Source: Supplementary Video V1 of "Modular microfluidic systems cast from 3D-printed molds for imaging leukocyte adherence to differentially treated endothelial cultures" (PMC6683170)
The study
The authors cast PDMS modules from 3D-printed molds. A barrier module keeps two human umbilical vein endothelial cell (HUVEC) cultures apart on one glass slide; it is then swapped for a flow module that encloses both in one channel, 200 µm high by design.

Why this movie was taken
It is the proof-of-principle perfusion experiment. One HUVEC culture was treated for 4 h with 1 ng/ml TNFα, the other left as control; both carry Celltracker red. Jurkat leukocytes (a human T cell leukaemia line) carry Celltracker green and are drawn through at 4 µl/min. The dark vertical strip is the gap left by the barrier (designed width 250 µm). The sides are not labelled in the frames; left control and right TNFα is likely but unsure. Flow is along the vertical axis, with the inlet just outside the view, probably above the top edge. Widefield fluorescence, 5x objective. The methods describe red images taken before and after the green time-lapse, so the red layer is probably a still. Frame interval and duration are not stated.

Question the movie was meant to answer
How do perfused leukocytes distribute and attach over time on the two endothelial cultures?

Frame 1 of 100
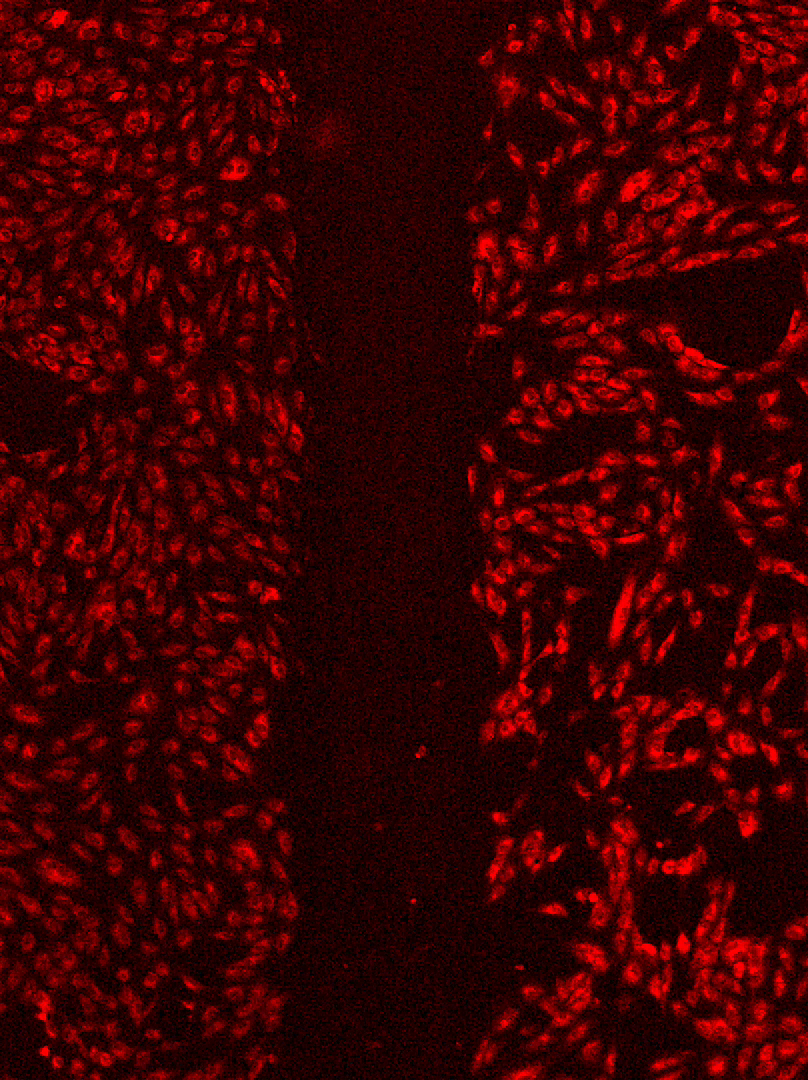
Two human endothelial cultures sit side by side in one channel, before any visible T cell has reached them. Resting endothelium normally binds few leukocytes. In other work, TNFα acts through NF-κB to put E-selectin, VCAM-1 and ICAM-1 on the endothelial surface within hours. Selectins slow passing leukocytes, and integrins such as VLA-4, which binds VCAM-1, hold them against the flow. By perfusing Jurkat cells over both cultures at once, the experiment asks whether TNFα-treated endothelium captures and keeps more of them than its untreated neighbour.

No Celltracker green signal is evident yet, so this is the baseline. The left culture, likely the control, forms a nearly continuous layer of closely spaced cells with one obvious hole at its outer side. The right culture, likely TNFα-treated, is patchier: many cells are spindle-shaped and border large bare areas. TNFα can make endothelial cells elongate and retract, but uneven seeding or loss during the module swap could also leave holes. Its brighter Celltracker red reflects dye content and cell thickness, not activation. Almost no endothelial cells have entered the strip between the cultures, so it offers a largely cell-free comparison surface, while the holes mean Jurkat counts should be judged against endothelial coverage.

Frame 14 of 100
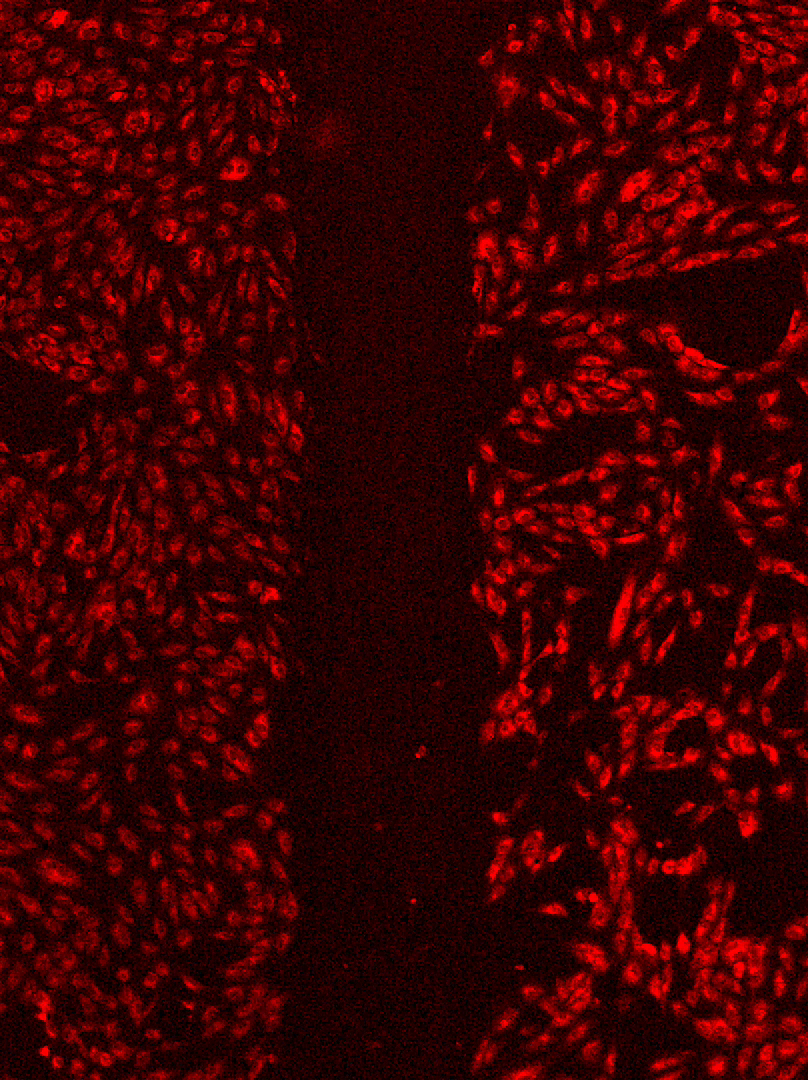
No Jurkat cells have yet reached either endothelial culture: no Celltracker green signal appears over the two layers, in their holes or along the bare strip. The T cells are probably still travelling through the tubing and inlet, since at 4 µl/min even a few tens of microlitres of dead volume would take several minutes to clear. This empty stretch therefore says nothing yet about how adhesive either endothelium is, because capture cannot begin until leukocytes pass by. It does show that neither culture carries visible green-labelled cells beforehand, so Jurkat cells that appear later can be counted as arrivals.

The endothelial cells keep the same positions and outlines, but if their Celltracker red layer is a single still, as is likely, that cannot be taken as evidence that they are stationary or holding on under flow.

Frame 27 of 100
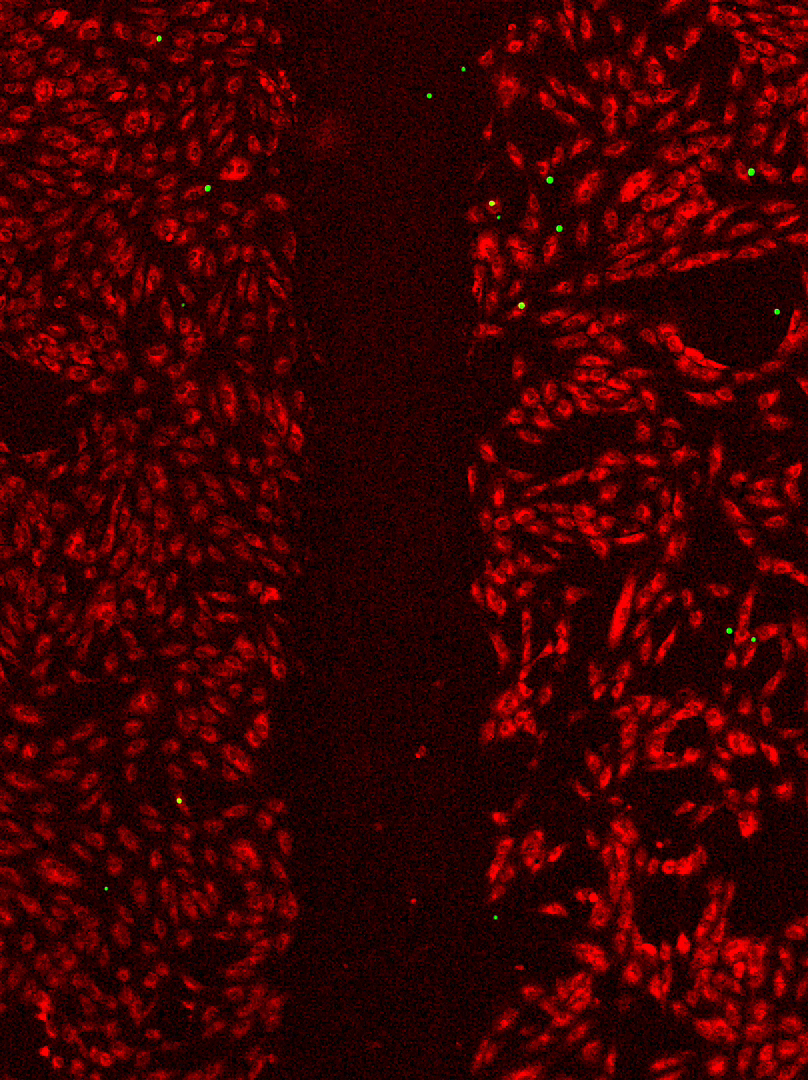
Jurkat cells have now reached the channel and some are already stopping, so endothelial capture can begin to be read. After a few faint specks, clear arrivals begin about midway through the interval, and most of the early ones that stay lie over the right culture's area; a bright cell on the bare strip is present for three frames and then gone. By the end about ten labelled objects lie over the right culture's area, roughly five over the left and two or three on the strip, though the smallest, dimmest ones could be fragments. Several round cells keep nearly the same position across successive frames, on both sides, which indicates arrest rather than passage. One beside the upper right cluster either shifted a few cell diameters along the flow axis or was replaced by another, so rolling is not established.

The right-hand bias fits VCAM-1 and selectin capture on TNFα-treated endothelium, but numbers are small and uneven delivery could produce it. One cell also sits still in the right culture's large hole, so settling or binding to exposed substrate can hold Jurkats without endothelial contact.

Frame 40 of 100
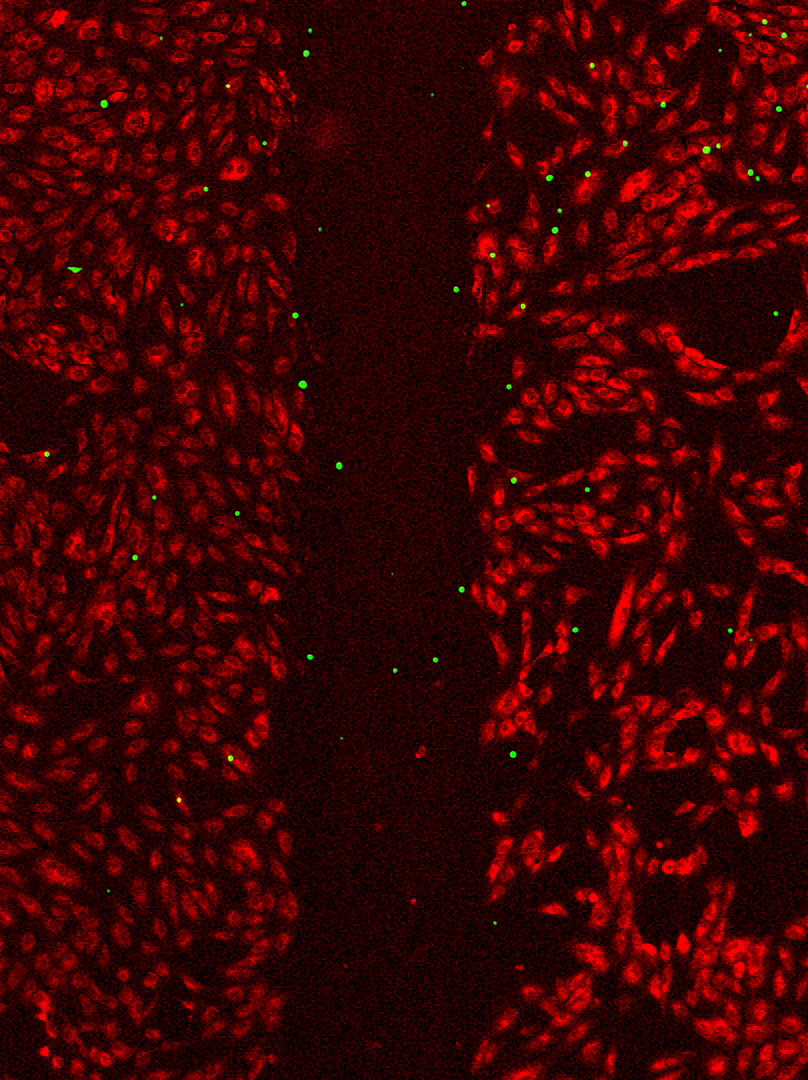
Jurkat accumulation has sped up, and many arrivals arrest rather than pass through. Labelled objects have risen to nearly thirty over the right culture and about fifteen over the left. A left-side cell stopped early in the interval is still held at its end, with only slight displacement, so the likely control endothelium also retains some T cells.

The bare strip now holds about fifteen, which is about one and a half times the left culture's density per unit area and close to the right's. Much of this lies along the margin beside the left culture, and the middle of the strip is close to left-culture density. One strip cell has stayed put for most of the interval, while another near the top disappeared. Settling or non-specific sticking under slow flow could therefore explain much of the left-side retention so far. The right-hand excess fits TNFα-induced capture but remains modest, and its clustering in the probably upstream third could reflect uneven delivery.

Several retained Jurkats now look dimmer and smaller without moving, probably through bleaching, dye loss or focus change. Fading could thus pass for detachment in later counts.

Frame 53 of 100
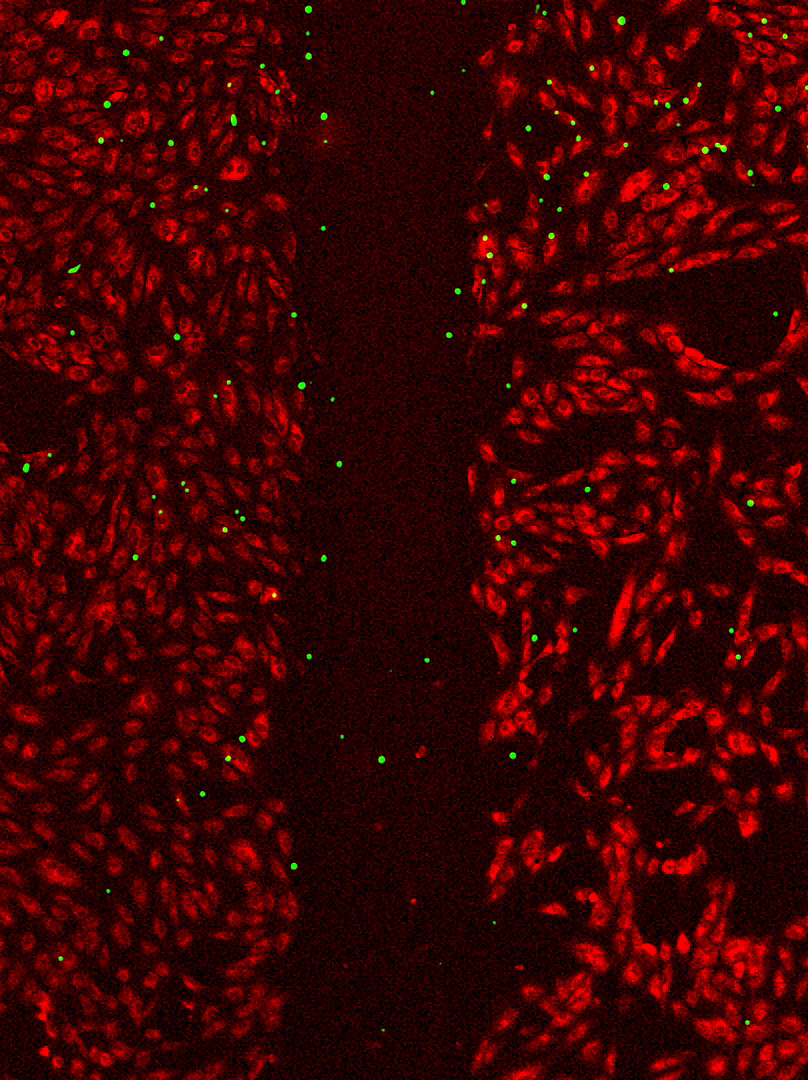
Jurkat capture is now strong on both endothelial cultures, but the advantage of the likely TNFα-treated side has narrowed. Labelled objects rise from nearly thirty to about fifty on the right and from about fifteen to nearly forty on the left. Most right-hand cells still lie in the upper third, whereas left-hand cells are spread further along the channel. Cytokine-induced VCAM-1 and selectins could aid right-hand retention, especially since that culture covers less area, but the faster proportional rise on the left suggests that delivery or non-specific sticking also matters.

The bare strip holds about 25 objects and, taken whole, is almost as dense as the left culture. Its cells crowd the margins, however, and its middle is now only about half as dense, so the likely control endothelium begins to hold more than open bare surface. One Jurkat stopping on the strip early stays held, and another creeps less than a cell diameter along the flow axis, so arrest needs no endothelium. Attachment is not always permanent, as a cell beside the right culture's edge vanishes early.

Some dim cells brighten again in place, so my earlier bleaching or dye-loss explanation is too simple; focus or display changes probably contribute.

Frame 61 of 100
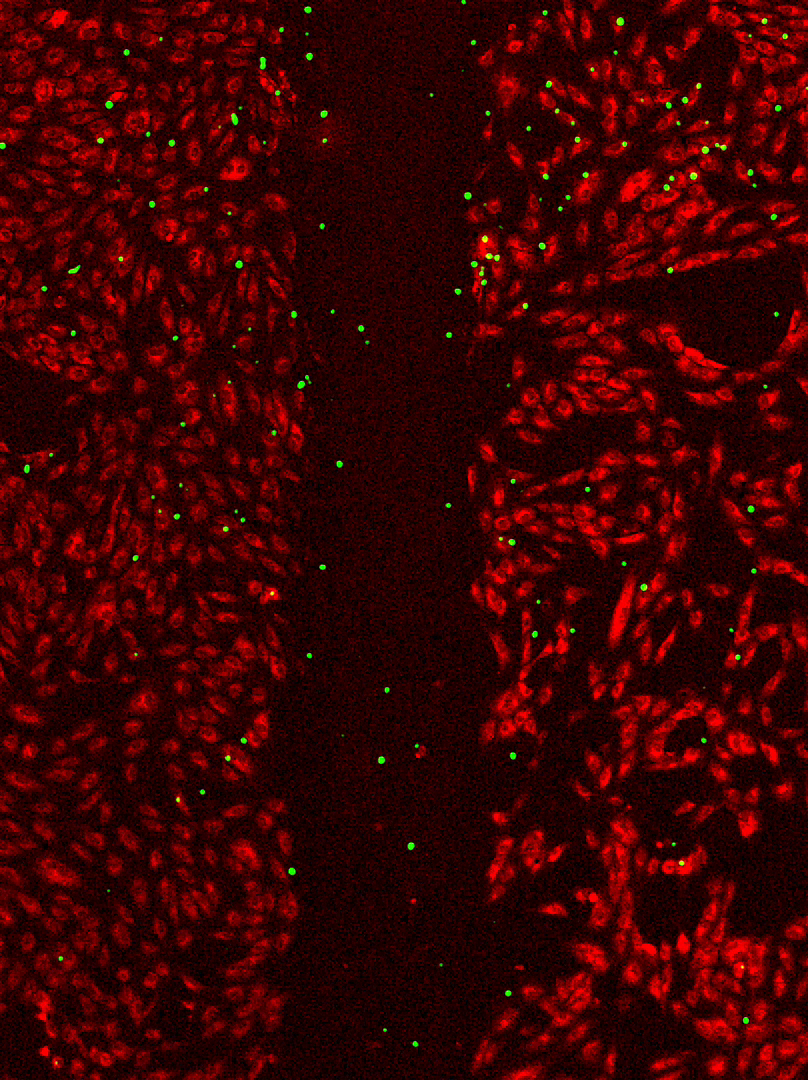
Both endothelial cultures keep accumulating Jurkat cells, and the right-hand advantage has largely stopped narrowing: labelled objects rise to about 70 over the right culture, 55 over the left and just over 30 on the bare strip. Right-side arrivals now include the lower half, so delivery to the upper third alone cannot explain the excess. A tight group also forms at the right culture's strip-facing edge, where several newcomers join Jurkats already held. Locally high VCAM-1 or selectin is one possible cause; disturbed flow at the cell edge or capture by bound Jurkats are others. One right-side Jurkat held since frame 27 shifts nearly two diameters obliquely across the flow, from a gap toward an endothelial cell, by crawling or slipping.

Adhesion on the likely control is real but not clearly specific. New cells there arrest and remain held, yet whole-strip density is almost as high, although the middle of the strip has only about three-fifths of it. One strip cell creeps about a diameter down the channel, suggesting weak, slipping attachment; another, held for most of the interval, has gone by the end. Others appear only briefly, as expected for passing cells.

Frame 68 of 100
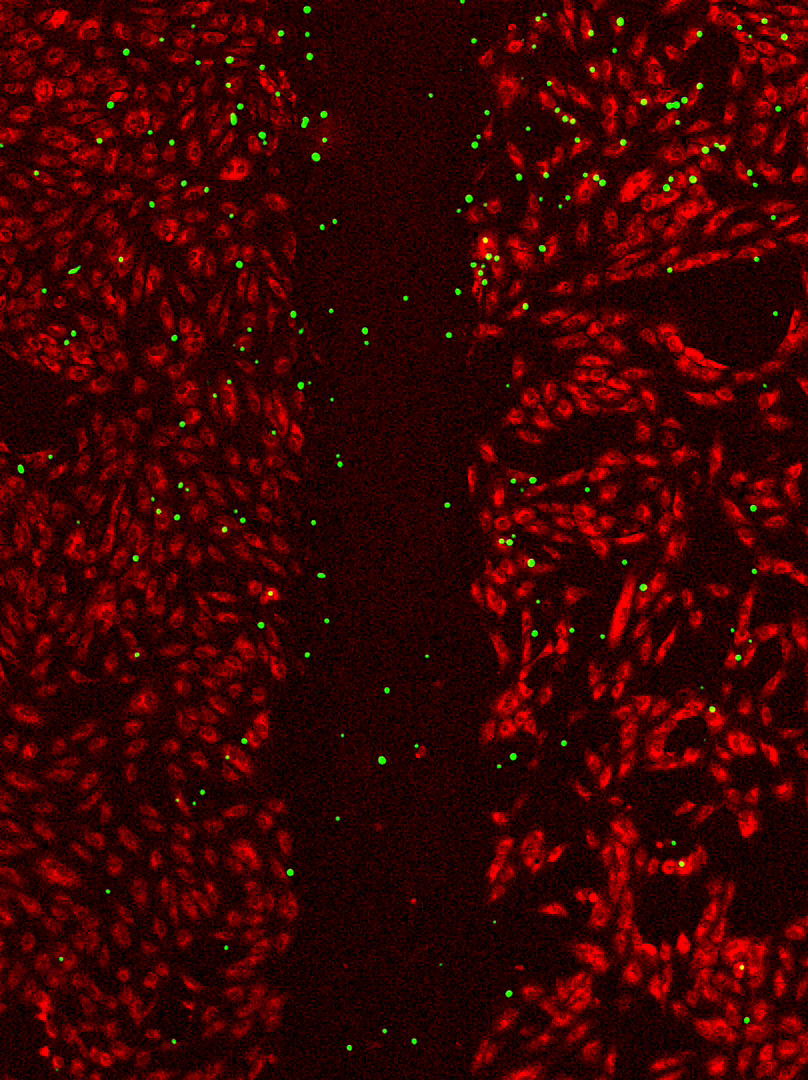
Jurkat capture continues on all three surfaces, with arrest still outpacing visible loss: labelled objects rise to about 90 over the right culture, just over 65 over the left and about 45 on the bare strip. Because the strip gains proportionally at least as much as either culture, part of this rise must reflect delivery and non-specific sticking. The right-hand lead still fits TNFα-induced VCAM-1 and selectins, but is not proof of them.

The tight group at the right culture's inner edge stays held but barely grows, which weakens the idea that bound Jurkats recruit many more there. New right-side cells stop mainly in the upper third, some in short rows across the flow rather than the downstream strings expected from secondary capture.

Along the strip's margin beside the left culture, a drawn-out body, probably a Jurkat or doublet, advances two to three cell diameters per frame away from the presumed inlet from frame 65 on. This is probably far slower than free passage and resembles rolling or tethered slipping, although its identity rests on even steps along one line. Another cell there appears mid-interval and creeps about a diameter the same way. One strip cell lower down vanishes early, so bare glass also holds some cells only loosely.

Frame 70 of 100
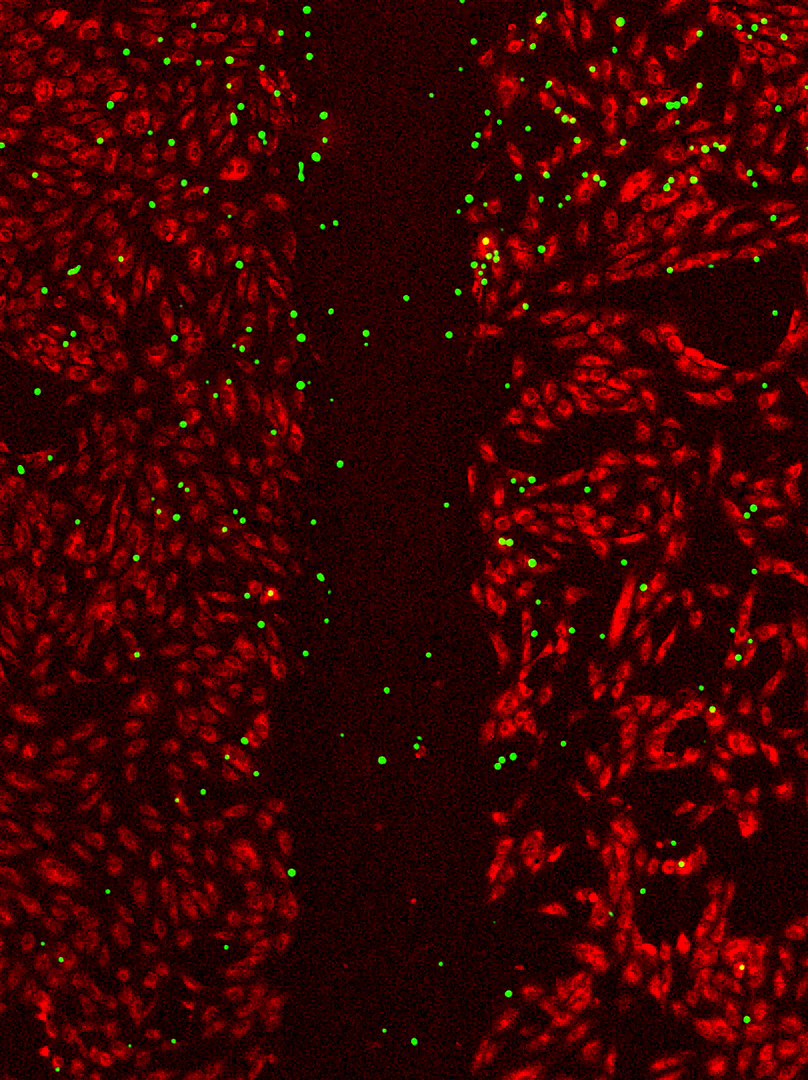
Endothelial cultures are holding their Jurkats better than the bare strip, which loses several over this short interval. Nearly all previously arrested cells on both cultures stay put. At least three on the strip, one of them close beside a retained neighbour, vanish within the first step, so some of the strip's earlier rise probably came from passing or weakly stuck cells. This slightly weakens my reading that its gains matched firm sticking elsewhere.

At the strip's edge beside the left culture, an elongated object, probably a Jurkat doublet, shifts about two cell diameters away from the presumed inlet, then about four, past a neighbour that stays fixed. If it is the same object, it is slipping or tumbling under shear; a doublet also catches more drag than a single cell.

New cells appear on both cultures, including one in the left culture's hole and one making a small trio at the right culture's lower inner edge. Two steps are too few to show a TNFα-specific difference in retention.

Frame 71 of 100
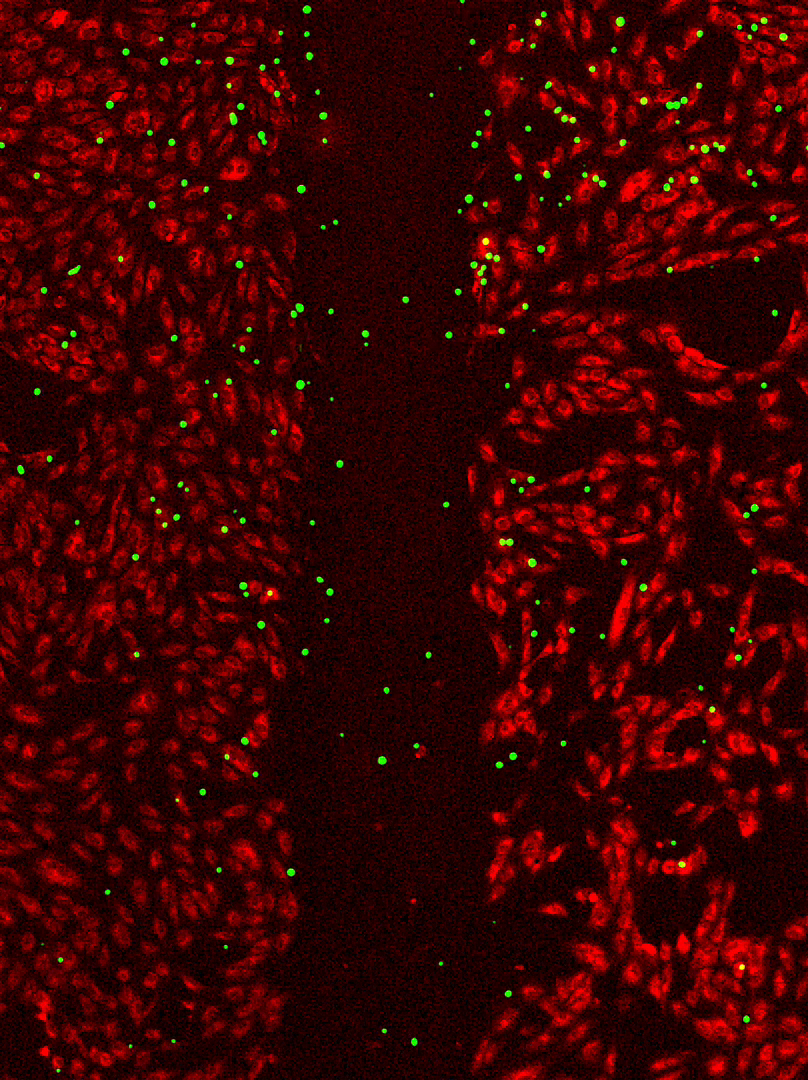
Most Jurkats hold firm on both endothelial cultures over this single step, while turnover is concentrated along the strip's margins. Beside the left culture, the elongated object is replaced by one rounder body about two cell diameters farther from the presumed inlet. If it is the same doublet, it kept slipping and either turned end-on or shed a partner. The neighbour it had passed is gone too, so its arrest was temporary. Farther along this edge another Jurkat disappears and a new one stops against a retained cell. Repeated traffic here suggests weak, reversible attachment along one flow path, though brief stops cannot be told from passage.

The left culture gains a few cells, including some beside bound Jurkats. On the right, a cell appears below the tight inner-edge group, but that group loses a member that had only just arrived. Attachment at the right culture's margin can thus be short-lived too, even if TNFα has raised its adhesion molecules. Cells already held for at least two frames nevertheless stay almost without exception on both cultures, whereas about three of some 45 such cells leave the strip, so endothelium of either kind seems to hold arrested Jurkats better.

